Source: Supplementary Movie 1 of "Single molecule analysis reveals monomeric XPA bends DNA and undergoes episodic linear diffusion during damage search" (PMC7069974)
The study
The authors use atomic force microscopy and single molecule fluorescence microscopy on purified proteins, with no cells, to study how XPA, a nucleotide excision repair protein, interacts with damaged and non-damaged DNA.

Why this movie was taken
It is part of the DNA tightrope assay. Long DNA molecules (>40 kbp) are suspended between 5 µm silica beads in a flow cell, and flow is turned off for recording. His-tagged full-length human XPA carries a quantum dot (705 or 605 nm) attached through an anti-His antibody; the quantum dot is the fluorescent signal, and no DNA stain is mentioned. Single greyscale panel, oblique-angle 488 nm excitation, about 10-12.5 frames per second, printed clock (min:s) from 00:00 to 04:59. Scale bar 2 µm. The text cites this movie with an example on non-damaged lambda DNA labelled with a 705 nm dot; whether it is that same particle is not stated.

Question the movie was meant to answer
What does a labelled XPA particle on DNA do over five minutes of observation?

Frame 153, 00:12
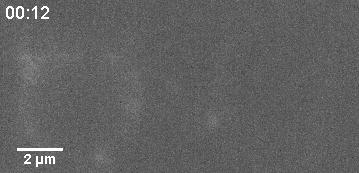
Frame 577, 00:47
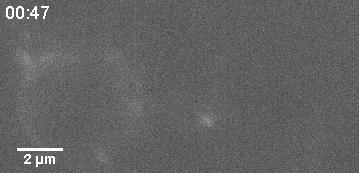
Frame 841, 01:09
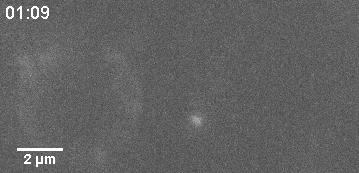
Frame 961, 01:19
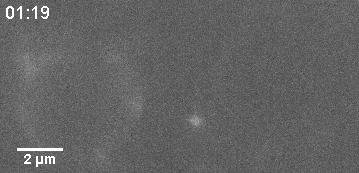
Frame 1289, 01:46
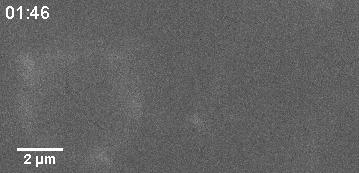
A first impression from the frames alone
XPA is either held or roaming in a separate band, and seldom occupies the DNA between. Seen: in the contact sheets the particle is either within about 0.2 µm of the hold or about 0.35-1.1 µm out on the second bead's side. The notes report only brief approaches between these (0.3 µm near 00:55, about 0.35-0.4 µm at 03:23 and 03:53). From 00:12 to 00:37 it moved constantly but stayed beyond about 0.45 µm. Inference: at 0.03-0.1 µm²/s a band 0.7 µm wide is explored in a few seconds, so a plain slider should have reached the hold several times in 25 s. One sticky site on otherwise uniform DNA does not predict this gap. It suggests a barrier beside the hold, a shallow well centred about 0.7 µm out, or a second mode of attachment (a looped or doubly bound particle, or a slack or crossing DNA) whose mean position is displaced. The earlier notes treat the band mainly as limited range and not as a two-well landscape.

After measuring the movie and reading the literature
XPA on DNA hops between preferred places
One labelled XPA particle either stayed at one place on DNA or spent time in a patch 0.45-0.85 µm away and at a stop 1.08 µm away, and was rarely seen in between, which suggests a few sticky places rather than even sliding; the paper's figure already plots the first 80 seconds of this track.

XPA is a DNA repair protein, and here one labelled particle was watched on a stretched DNA for five minutes. The first reader said it was either held or roaming in a separate band, and seldom in between.

What could not be done comes first: only every seventh frame was available, there is one particle, and no other movie is a matched test. So the full-rate histogram the claim asks for is missing, and the cause is untested.

The observation holds in 4 of 4 long excursions. One of 167 good frames lay 0.12-0.42 µm from the hold, 4 of 170 with entry and exit. Dropped fits lay in the band, and the levels moved with stage drift, so neither the quality cut nor image compression explains it. But the gap is not clean: outside the excursions 14 of 319 frames fall in it, mostly at 0.12-0.28 µm.

Two wells are too few. The far part of the band is a separate stop at 1.08 ± 0.03 µm, reached in 4 of 4 excursions. The near part is better described by positions near 0.55 and 0.73 µm than by a flat zone; leaving out each excursion supports this 4 of 4 times, by small margins. Within it the particle keeps no memory of position over 0.58 s. Main levels lie on one line within 7 nm.

Free sliding beside one sticky site explains this poorly. A few weak stops explain the emptiness during excursions, but that model fails on the short hops made during holds, 0.2-0.4% predicted against 4.4% seen. Adding a weak stop near 0.2 µm repairs this only partly, and a barrier beyond it improves the match. I therefore prefer several stops, at about 60%, and keep a barrier at about 20%. A second attachment mode is weakened by collinearity, yet the spot dims on leaving in 3 of 4 departures and brightens on return in 3 of 3, unexplained.

Movie 2 is nearly stationary. Movie 3, in high salt on UV-damaged DNA, shows that the tracker can see the zone filled.

The paper already shows most of this. Fig. 5c plots the first 80 s of this very particle, marks the hold and outer stop as pause sites and labels most of the band short-range motion. The text says XPA returns to certain positions, perhaps distorted sequences. XPC-RAD23B shows constrained motion linked to AT-tracts on undamaged DNA. What is left is modest: a measured empty stretch, and the possibility that this particle's short-range phase is exchange between weak stops. More molecules at full frame rate would test it.

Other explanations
1. A barrier near 0.3-0.45 µm (bound protein, kink), alone or with several stops: about 20%. For: the particle reaches 0.12-0.3 µm from the hold but hardly from the band; adding a 2-3 kT barrier to the many-stop model with a 0.2 µm stop raises the share of simulated movies meeting both gap conditions from 25-37% to 49-84% and lengthens excursions towards the observed 26 s. Against: it adds a parameter; the two-well-plus-barrier versions tried fit badly (0.1-1.0 excursions per movie, outer share about 0.5, hold gap 0.3-0.5%), though they were not optimised.
2. A second attachment mode (loop, two-site tether, crossing DNA): about 12%. For: light falls on leaving the hold in 3 of 4 departures (6141 to 4632, 7373 to 5357, 7393 to 4221; not 4465 to 4428) and rises on return in 3 of 3 (3861 to 7308, 4142 to 5452, 4941 to 6269), which motion blur does not explain. Against: collinear, sideways scatter about unchanged, several tight positions rather than one floppy one. Uneven oblique light, focus or blinking could dim it.
3. One sticky site plus plain diffusion: about 4%. Against: test (a); occupancy not uniform (KS p = 2e-7, optimistic because frames are autocorrelated).
4. Tracking, drift or codec artefact: about 3%. Against: co-movement with drift and the authors' own Fig. 5c trace.
5. Two dots: about 1%. The hold is at background (96.4-96.7 against 95-96) when the particle is out.

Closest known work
Nearest: PMC7069974 (source, opened). Same particle plotted; preferred positions and two pause sites stated. Left as new: the near-empty stretch measured over 300 s, the outer stop reached in 4 of 4 excursions, and possible sub-positions in the band.
PMC6895271 (opened, passages): XPC-RAD23B on undamaged lambda DNA shows diffusive, immobile and constrained motion, the last correlating with AT-tracts. Same: sequence-linked constrained motion of a repair protein on undamaged DNA. Differs: other protein, DNA curtains, population map; no single molecule alternating among several places with an empty stretch in the passages read.
PMC12618267 (opened, passages): GAGA factor slides back and forth between neighbouring motifs. Same: fast exchange between sites. Differs: 100-200 bp, sequence-specific factor.
PMC3936710 (opened, passages): TRF1/TRF2 on tightropes, landscape about 3 kT rougher on telomeric stretches, inferred extra barrier at the junction. Differs: engineered repeats.
Rad4-Rad23 constrained motion was read only as described in PMC6895271.

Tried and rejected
- Codec or pixel locking: rejected, levels follow stage drift.
- Quality-cut bias: rejected, dropped fits lie at 0.56-0.87 µm.
- Off-axis DNA: no sideways offset in the image plane; depth not testable.
- Second dot at the hold: background there.
- Motion blur as cause of dimming: width along DNA 4.87 against 4.56 px while summed light falls about 42%.
- Simple traps-only model with four wells: fails on hops during holds (0.2-0.4% against 4.4%); needs a further weak stop or more.
- Two-well with barrier, as tried: fails on several statistics.
- Movie 3 as a uniform control: not strictly uniform (KS p = 2e-7), only without an empty zone.
- Not runnable here: full-rate histogram, DNA stain, sequence mapping, more molecules.
- Searches found no closer report.

